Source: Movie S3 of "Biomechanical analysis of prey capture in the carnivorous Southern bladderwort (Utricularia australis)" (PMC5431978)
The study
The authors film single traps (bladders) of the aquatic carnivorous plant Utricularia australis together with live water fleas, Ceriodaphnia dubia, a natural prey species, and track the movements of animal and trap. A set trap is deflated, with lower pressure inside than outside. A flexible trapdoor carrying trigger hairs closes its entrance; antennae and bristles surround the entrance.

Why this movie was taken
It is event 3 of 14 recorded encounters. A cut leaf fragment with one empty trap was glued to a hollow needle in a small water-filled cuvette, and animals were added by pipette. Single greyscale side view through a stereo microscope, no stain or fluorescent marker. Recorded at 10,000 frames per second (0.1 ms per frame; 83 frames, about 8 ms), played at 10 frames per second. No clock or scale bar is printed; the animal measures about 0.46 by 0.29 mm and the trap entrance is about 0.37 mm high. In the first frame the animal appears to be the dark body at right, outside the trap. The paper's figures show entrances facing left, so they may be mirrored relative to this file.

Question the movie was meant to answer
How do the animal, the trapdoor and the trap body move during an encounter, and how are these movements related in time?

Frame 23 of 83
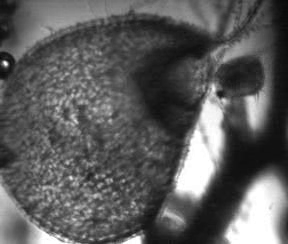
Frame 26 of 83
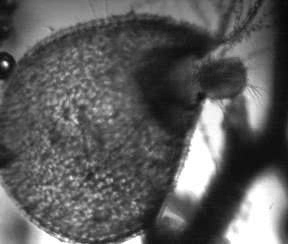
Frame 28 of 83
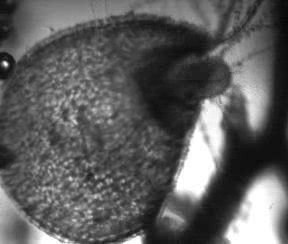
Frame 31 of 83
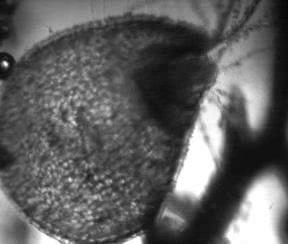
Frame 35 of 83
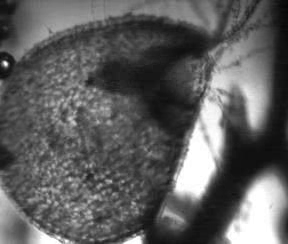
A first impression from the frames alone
Prey stalls in the doorway and then shoots inward, and the trap's recoil reverses in step. The animal slows while its body fills the entrance, then its head crosses the lumen faster than at any earlier time. The bladder backs off during the slowing, then pauses and edges forward during the second acceleration. A body nearly as tall as the entrance could act as a brief plug, while the walls retain suction that is released once it clears. Suction capture of near-gape-sized prey would then be a two-stage process. The speeds come from different body parts (rear outside, eye inside), so rotation or stretching could exaggerate the contrast.

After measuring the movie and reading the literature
Tight-fitting prey: bladderwort trap lunges twice
In the four filmed captures measured here in which a water flea rubbed or briefly blocked the doorway, the bladder lunged forward, fell back while the animal was in the doorway, and lunged again as it got through; two captures of looser-fitting animals showed no such fall-back and second lunge, and why this happens was not tested.

What was not tested comes first. There are no empty firings, graded beads, flow tracers or pressure readings in this data set, so the cause of the effect is inferred.

A bladderwort bladder fires when its squeezed walls spring apart and pull in water and prey. Here the animal is 0.78 as tall as the entrance. The first reader saw it slow in the doorway, then shoot in, while the bladder's recoil reversed. The pixels bear this out. The animal's rear speeds up to 7.9 px/frame by frame 27, drops to a mean near 5 over frames 28-31, and its front then crosses the lumen at about 20 px/frame. Body length shows that switching from rear to head does not create the acceleration. It is a slowing, not a stall. The top wall goes forward about 7 px, back to about 4 by frame 32, forward about half a pixel or more by 34-35, then back. The second lunge is small here and clearest in the upper wall; the needle stays still.

The trap lunged twice in 4 of 4 blocked events measured, of 6 the paper lists, and in 0 of 2 smooth events measured, of 8 listed. In each blocked event the second lunge comes about when the animal clears the entrance, 0.8 to 4.3 ms after the first peak. That fits a brief plug: inflow falls, the stalk pulls the trap back, the plug clears and inflow pushes it forward again. Prey pressing on the rim could do the same.

Several results go against a simple plug. The top silhouette sank on through the plug without a clear pause, so stored wall suction is unsupported. In event 12 the wall texture drifted back before the body entered. The authors' plots show a clear prey dip in only 3 of 6 blocked events (not in 9, 11 or 14), and smooth event 7 shows a fall and second rise. Smooth event 1 advances in two steps without reversing, and the background shifts about 1 px during event 8's second lunge.

Most of the finding is already in the source paper: it names this movie among blocked events, plots the same dip and reports a single forward strike. I found no second lunge in its text or in Figs 2, 3 and S1-S12; the end of Methods was not read. Two other papers were checked by keyword only. What is left as new is that the strike splits in two in these four blocked events. The mechanism remains open.

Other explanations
(1) Contact force: the prey pressed against the rim pushes the trap back and its release lets it spring forward. Contact is seen; force not measured. Not separable from the plug; about 0.25. 
(2) Free ringing of the trap on its stalk. Against: intervals differ about five-fold and follow prey transit; no reversal-and-second-lunge in CE01 or CE06. For: each trap has its own mounting and stiffness; two controls only; no empty firings. About 0.13. 
(3) Narrow throat alone speeds the prey (the paper's explanation of peak acceleration). Explains stage two, not the slowing or trap reversal; CE07's uneven speed without blockage favours noise or flow here. About 0.07 alone. 
(4) Artefact (rear versus eye, rotation, drift). Against: body-length check, steady needle, several patches, and the authors' whole-contour plot (Fig. S3) shows the same dip. About 0.05.

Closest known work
Nearest: PMC5431978 (source, opened). Same: blockage, size threshold, prey speed dip as a plot, one forward strike with its mechanism. Left as new: the strike splits into two in the 4 blocked events measured. PMC5608911 (opened by keyword only): passages returned contained nothing on plugging or recoil. PMC4717191 (opened by keyword only): no term matched, which is weak evidence of absence. PMC3103537 (search hit, not opened): spontaneous firings and mechanical oscillations, relevant to ringing. Vincent et al. 2011 (ref. 7) not read; known only through the source paper.

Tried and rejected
Phase correlation jumped on the top wall; replaced by template matching. Upper-lip patches overrun by prey and poorly matching texture and wall patches in S1, S6, S8, S9 and S12 were set aside; this leaves few usable patches in some movies. Silhouette edges as a proxy for wall relaxation: no clear pause in CE03, unusable in CE12, noisy in CE08. CE08, CE09 and CE12 prey timings were read by eye (CE12 also by dark area outside the trap). CE06 also has a weak bump before its main lunge and a small later one in a knob patch; CE01 has a shoulder near 42-44 and then moves on; neither is a fall-back and second lunge of the main outline, but this judgement was made by eye on the plots without a preset threshold. The paper was read alongside the first measurements, so movie choice and measurement were not blind.

